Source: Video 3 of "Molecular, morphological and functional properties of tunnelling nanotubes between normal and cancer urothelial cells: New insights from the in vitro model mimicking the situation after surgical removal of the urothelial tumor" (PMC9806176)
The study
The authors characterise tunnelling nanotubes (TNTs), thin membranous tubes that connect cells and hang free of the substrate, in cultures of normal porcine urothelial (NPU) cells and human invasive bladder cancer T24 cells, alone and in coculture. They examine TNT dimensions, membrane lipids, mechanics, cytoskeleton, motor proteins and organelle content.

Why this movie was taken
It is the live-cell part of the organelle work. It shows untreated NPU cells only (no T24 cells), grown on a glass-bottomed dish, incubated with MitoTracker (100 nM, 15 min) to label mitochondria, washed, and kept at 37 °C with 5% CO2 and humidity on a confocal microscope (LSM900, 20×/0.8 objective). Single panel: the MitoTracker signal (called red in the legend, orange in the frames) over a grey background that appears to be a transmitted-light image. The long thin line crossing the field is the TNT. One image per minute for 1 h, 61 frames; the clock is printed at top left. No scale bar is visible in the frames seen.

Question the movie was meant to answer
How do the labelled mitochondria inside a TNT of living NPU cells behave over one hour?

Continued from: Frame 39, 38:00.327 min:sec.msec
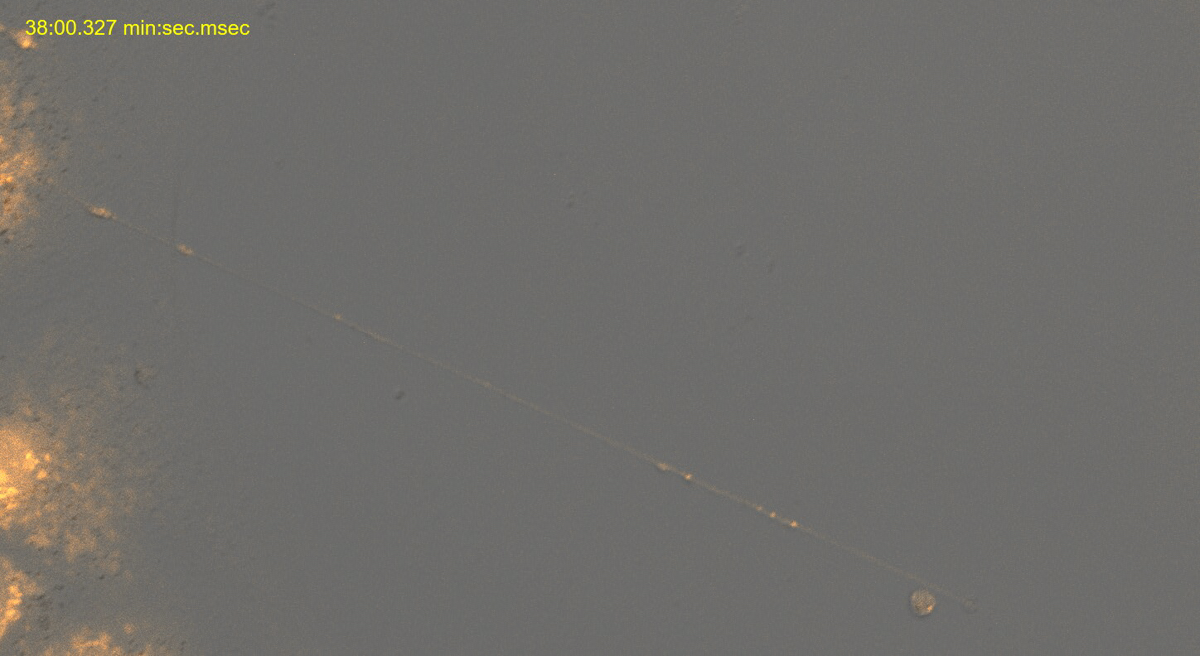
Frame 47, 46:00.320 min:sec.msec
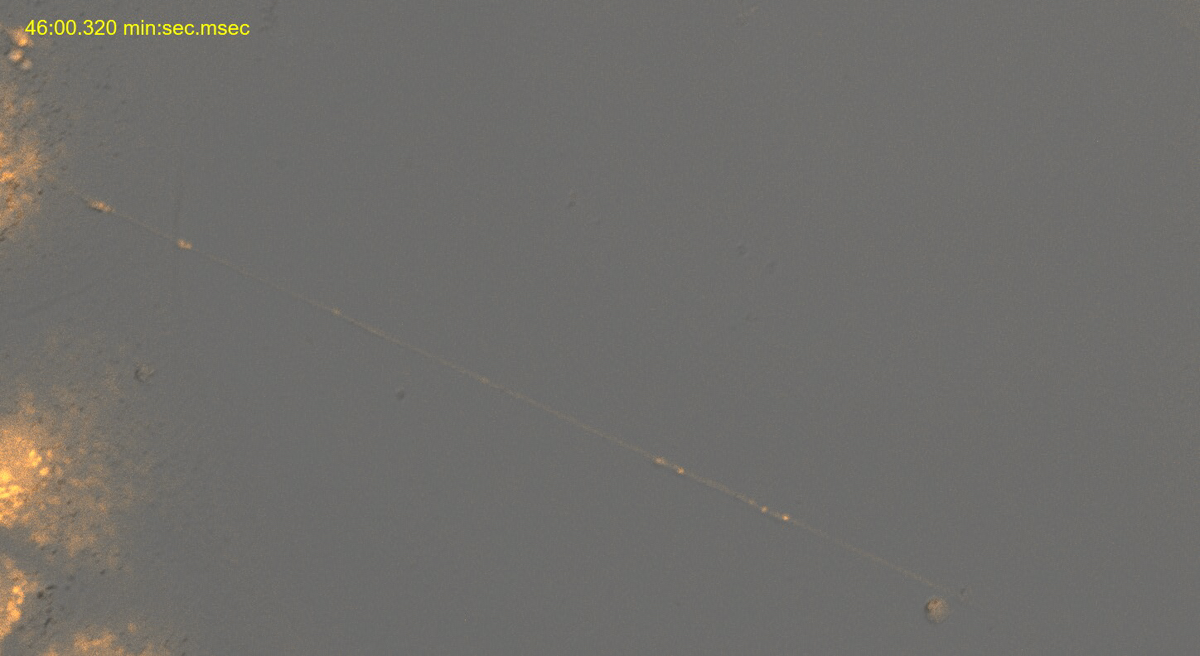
The outer half of the tunnelling nanotube speeds up its creep toward the cells. Still no mitochondrion makes a fast run, and the movement is again not a smooth gradient. The innermost member of the distal group moves inward only a little, while those beyond it shift together by somewhat under one percent of the visible length, roughly keeping their mutual spacing. The gap between the two innermost members therefore narrows gradually by about an eighth. This step argues against simple tilt and fits local shortening of the tube, or mitochondria on a shared cytoskeletal track slowly slipping past a better-anchored neighbour. Motor-driven drift is possible, but would be exceptionally slow and halting.

The tube also continues shifting sideways while dish debris stays still. The mitochondria of both neighbouring cells move the same way but only about half as far as the tube's base, so movement of the cell margin explains part of the shift and displacement of the attachment itself probably adds to it. The ring-like body moves inward again, whereas the rounded body moves outward, against the creep, and so is probably not driving it. Two small stained fragments appear beside the upper cell in the last minute, probably loose material.

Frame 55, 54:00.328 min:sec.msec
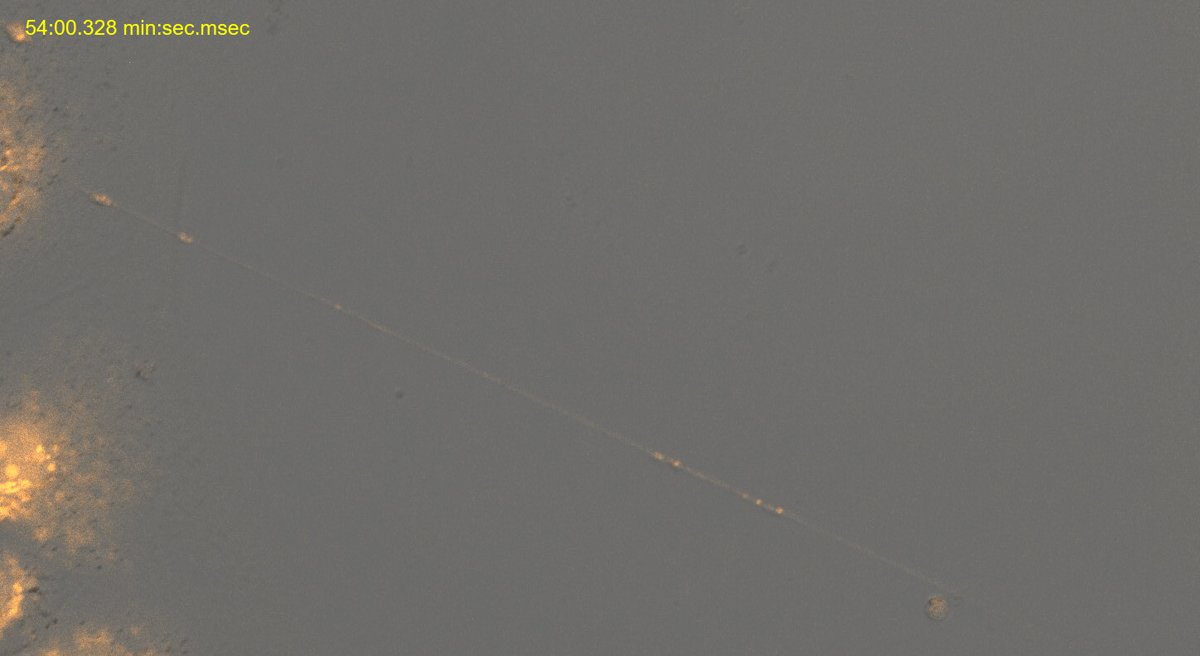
The outer part of the tunnelling nanotube keeps creeping toward the cells, and none of its mitochondria makes an independent fast run. The innermost distal mitochondrion moves inward only slightly, while those beyond it advance together by somewhat under one percent of the visible length, so the gap between the two innermost narrows further, by nearly a fifth. This repeat of the earlier step supports local shortening, or a shared cytoskeletal track slipping past a better-anchored neighbour. These labels cannot decide between them.

The tube also keeps shifting sideways, now most at the cell-side end and less toward the distal group, while dish debris stays still. The upper cell's mitochondria move the same way, nearly as far as the tube's base, and the lower cell's somewhat less. That pivot fits an attachment carried by the moving upper cell. The two stained fragments beside that cell drift away within a few minutes and never approach the tube, so they neither enter nor pull it.

The rounded body barely moves on balance while the distal group creeps inward, which again makes it an unlikely driver. The middle mitochondria remain faint but in place.

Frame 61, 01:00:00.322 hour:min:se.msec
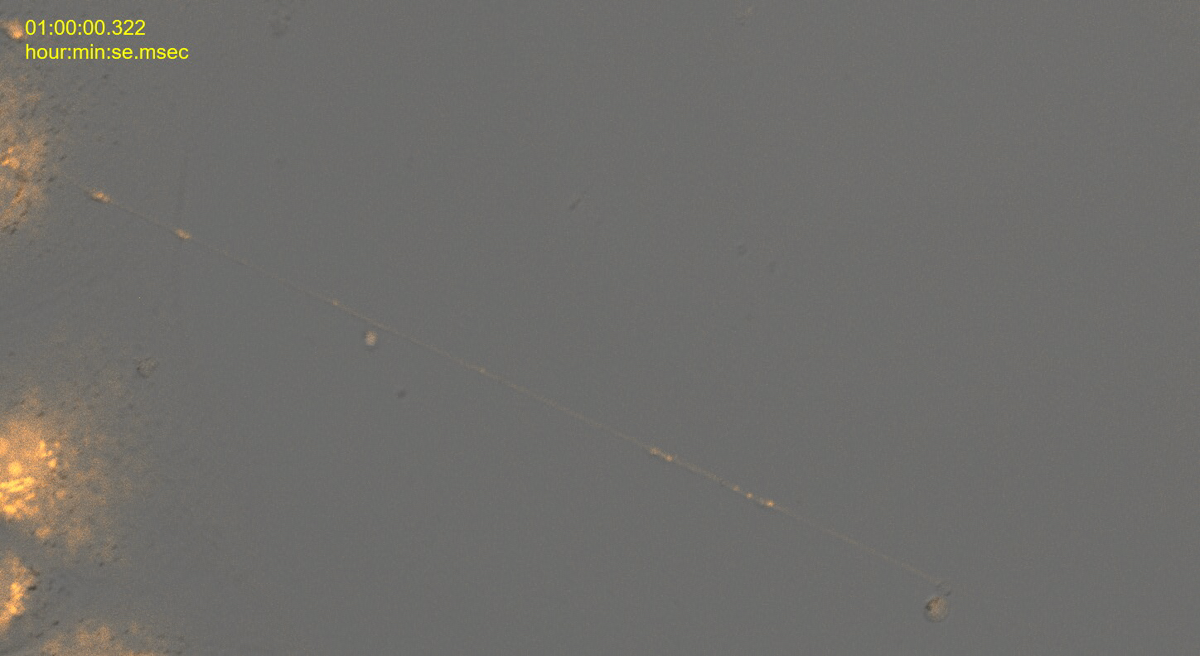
The outer distal mitochondria move closer to their innermost neighbour, ending the hour with their fastest relative movement yet, though still no fast run. The innermost member nearly keeps its spacing from the middle and cell-side mitochondria, while those beyond it advance gradually inward together by somewhat under one percent of the visible length. The gap between the two innermost shrinks by about a fifth; they still resolve as two bodies, so fusion is not shown.

Uniform shortening would have narrowed every gap, so loss mainly at this one place makes slow slippage inside the tube, perhaps on a shared cytoskeletal track, or contraction of that short stretch likelier. Yet the end of the staining, with its ring-like body, has come inward about as far over the hour as the outermost mitochondrion, so the outer tube and its contents are probably withdrawn together.

The rounded body barely moves, so it is still not an evident driver. A weakly stained body drifts up to the straight tube in the last two minutes without bending it, probably debris. Over the hour, the large and middle mitochondria stayed parked while the five distal ones crept toward the cells in unchanged order. None visibly entered or left, so transfer between cells was not seen.

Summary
Normal urothelial cells extend a straight tunnelling nanotube across a cell-free gap, probably from the upper cell, carrying a sparse, ordered row of MitoTracker-labelled mitochondria. Known TNTs contain actin and sometimes microtubules that can support transport, but no fast run appeared here. The two large cell-side bodies and the two middle mitochondria kept nearly constant spacing for the whole hour. The five distal mitochondria crept toward the cells from the first minutes, at a slow and only mildly varying rate. By 14 min the outermost had closed on the second large body by just over 1% of their separation, and by 60 min by about 6–7%. The whole tube also shifted sideways past stationary dish debris, in the same direction as the cells' own mitochondria and most at its cell-side end, so the moving upper cell probably carried its base. A stained drifting body crossed its line at 8–9 min without bending it, consistent with a free-hanging tube.

Several distal gaps narrowed by roughly 7–12%, while cell-side spacing changed by about 1%. The staining ends beside a pale ring-like body, present from the start, and this end moved inward as far as the outermost mitochondrion. The outer tube was therefore probably withdrawn with its contents, with additional slippage or local contraction between the two innermost distal mitochondria. No recipient cell was seen.

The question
Partly answered. The cell-side and middle mitochondria stayed parked, moving with the tube, and none visibly entered, left or passed another. The distal group showed slow, one-directional creep toward the cells throughout. The clearest relative movement was between its two innermost members, whose gap fell by about 7% by 14 min, a fifth by 38 min and more than half by 60 min. In nanotubes between heart cells, mitochondria average about 17.5 nm per second, and about 4 nm per second when microtubules are disrupted [PMC5833423]; without a scale, the speed here cannot be compared with these. The movie cannot separate motor transport, cytoskeletal slippage and membrane shortening, would miss brief returns within a minute, and does not show transfer to another cell.

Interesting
First, two neighbouring distal mitochondria converged far more than the others. One may be better anchored, or that stretch may contract locally; fusion is unproven. I am confident of the convergence, not its cause. Faster imaging with labelled membrane and microtubules, plus motor inhibitors, could test this.

Second, the distal tube probably shortened while staying straight, suggesting that tension was maintained as membrane or actin was withdrawn. In membrane tubes pulled from axons, actin retracts toward the base and contracts without myosin II [PMC13578904], so such a process is plausible but not shown here. I am moderately confident of the shortening, since tilt could contribute but cannot readily explain the uneven gaps. Three-dimensional imaging with bleached membrane marks, actin and myosin inhibition and laser cutting would help.

Third, the stained end and its ring-like body withdrew, ending beside the rounded body. I am fairly confident of the withdrawal, but not of what the end is: a free or retracting tip, or a junction where a thinner, barely visible thread continues to a partner outside the field. A wider field, a membrane dye and correlative electron microscopy could identify it.

